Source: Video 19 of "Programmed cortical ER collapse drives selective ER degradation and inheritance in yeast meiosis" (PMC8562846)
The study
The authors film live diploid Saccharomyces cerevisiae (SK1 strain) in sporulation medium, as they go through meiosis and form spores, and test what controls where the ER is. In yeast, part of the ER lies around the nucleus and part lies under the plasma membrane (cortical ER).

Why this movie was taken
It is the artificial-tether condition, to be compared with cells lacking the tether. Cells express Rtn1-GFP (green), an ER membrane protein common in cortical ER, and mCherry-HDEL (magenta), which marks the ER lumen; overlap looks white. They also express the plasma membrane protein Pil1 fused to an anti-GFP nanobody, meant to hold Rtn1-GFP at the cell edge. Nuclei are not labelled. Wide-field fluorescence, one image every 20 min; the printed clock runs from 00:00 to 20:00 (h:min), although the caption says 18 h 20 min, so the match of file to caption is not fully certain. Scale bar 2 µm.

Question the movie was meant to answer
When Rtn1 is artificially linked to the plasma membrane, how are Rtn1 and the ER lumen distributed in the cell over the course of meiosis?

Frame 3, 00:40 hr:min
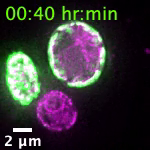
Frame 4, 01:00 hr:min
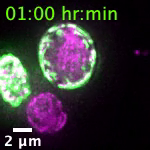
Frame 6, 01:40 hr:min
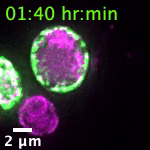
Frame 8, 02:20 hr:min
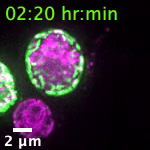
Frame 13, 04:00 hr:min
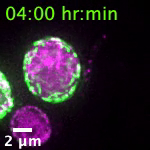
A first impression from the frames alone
Tethered cortical ER keeps its Rtn1 but loses most of its lumenal marker in one episode. Frames: strong HDEL follows about nine-tenths of the Rtn1 rim at 00:40 but about a third by 02:20, with no further loss to 04:00. Over the same time the interior HDEL brightens and the Rtn1 segments stay in place. Knowledge: reticulons curve and narrow ER, and meiotic cells withdraw cortical ER. Inference: pulling the ER network inward against a membrane pinned through Rtn1 may drain or narrow its lumen, or sever the pinned ER from the rest. An artificial tether could thus split one continuous organelle into a membrane-rich, lumen-poor cortex and a lumen-rich interior. Local saturation and the lack of a second membrane marker limit this reading.

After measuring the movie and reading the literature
Pinned ER protein stays while lumen marker withdraws
In one yeast cell filmed through meiosis, an endoplasmic reticulum protein pinned to the cell edge stayed there while part of the marker for the organelle's interior moved inward, as the authors already showed for this same cell.

What could not be tested comes first. No second membrane marker, continuity test or ultrastructure exists here, so draining, severing and withdrawal of unpinned ER cannot be told apart. Only one Rtn1-tethered cell can be scored.

In yeast meiosis much of the cortical ER leaves the plasma membrane and gathers inside. In this cell Rtn1-GFP was pinned to the edge through Pil1. Rtn1 stays: measured where the image is mostly unclipped, GFP falls only from 136 to 129 between 00:40 and 02:20. HDEL, the lumen marker, leaves in one episode: mean rim signal drops from 157 to 108 and then stays level, while the interior rises from 127 to 166. Across the cell the two markers go from positively to negatively correlated.

The reader's 'most' is not secured. The loss is 90% to 50% of the rim at one threshold and 76% to 18% at another. Median raw loss per angle is 35%. At 15 unclipped angles it is 25%; HDEL per Rtn1 on the outer flank falls 19% and is back at its start by 04:20. Residual HDEL still follows Rtn1. The Rtn1 pattern also drifts (correlation 0.58 by 04:00).

With Scs2 pinned, the same split appears in one well-fitted cell, though its rim ratio partly recovers. Without a tether, one cell in each of two movies keeps the markers positively correlated. Scs2 is not a reticulon (established knowledge), so special narrowing by Rtn1 is not required.

I infer ordinary collapse with partial retention: the unresolved rim holds pinned and unpinned ER, and the unpinned part withdraws with its lumen. Some emptying of pinned membrane is not excluded, since HDEL falls where Rtn1 remains. Against strong emptying, forced tethering reduces degradation of lumenal Pdi1, read by the authors as more retained ER, and about 80% of Rtn1-tethered cells keep large cortical spans.

The observation is in the source paper. It reports collapse with reduced cortical HDEL in 27 of 30 cells, and Fig. 4E shows this cell with an intact Rtn1 rim and arrowheads at HDEL gaps. The paper also proposes reticulon-aided fission. Reticulon constriction and segregation from lumen are known in other systems. What is left is a caution from one cell: cortex called 'devoid of ER' by HDEL can still carry pinned Rtn1. The score is low because the finding is real but smaller than claimed, already shown, and its proposed mechanism is untested.

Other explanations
1. Pinned membrane itself drained or narrowed, about 15%. For: HDEL falls at sites keeping Rtn1; reticulons constrict ER or segregate from lumen elsewhere. Against: also with Scs2; the fall at unclipped sites is only 25% and partly reverses; residual HDEL follows Rtn1; forced tethering lowers Pdi1-GFP ERphagy, which the authors read as more ER retained. No lumen width measured.
2. Severing of pinned from interior ER, untested: compatible with either reading; the paper already proposes reticulon-aided fission but cannot rule out an indirect effect.
3. Interior haze and threshold choice inflate the apparent loss, about 12% as a main explanation, and likely as a contributor. For: loss ranges from 19% to over 90% by measure. Against: correlation reverses sign; Fig. 4E shows HDEL gaps.
4. GFP clipping, bleaching or video compression, about 3%. Against: clip-poor measures keep GFP; neighbours do not fade alike; separate panels in Fig. 4E agree.

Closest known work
Nearest, opened: PMC8562846 (source): same cell, same observation, collapse counted in 27/30. Left as new: only the caution that cortex called 'devoid of ER' by HDEL can still carry pinned Rtn1-GFP, and the untested idea that this membrane is lumen-poor. PMC6876568 (opened at passages): reticulon constricts and fragments ER and cuts lumen continuity in fly and COS-7 cells; there Rtnl1 and KDEL share puncta; no tether, no meiosis. PMC6742417 (opened at passages): RTN4a segregates from lumenal blobs at nanoscale in mammalian cells; no tether or collapse. PMC3322162 (search entry only, not opened): yeast eisosomes do not overlap cortical ER.

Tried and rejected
A check outlines failed in f1-6 (clock) and are unused; a check returned nothing. Automatic V18 outlines failed (inliers 0.38-0.68), so V18 and V16 use hand-placed discs. Segment-by-segment match of later HDEL to retained GFP is weak (r 0.37). HDEL contrast between Rtn1-bright and Rtn1-dim angles rests on 2-7 dim angles up to f12 (10 at f13) and is not used. V17 neighbour: 0.84 to 0.48 by f9 but back to 0.71 by f15-16, with poor early fits (0.58-0.69 in f1-3) and a cut outline; supportive at most. The clip-free test weakened the first claim that 'most' HDEL is lost.

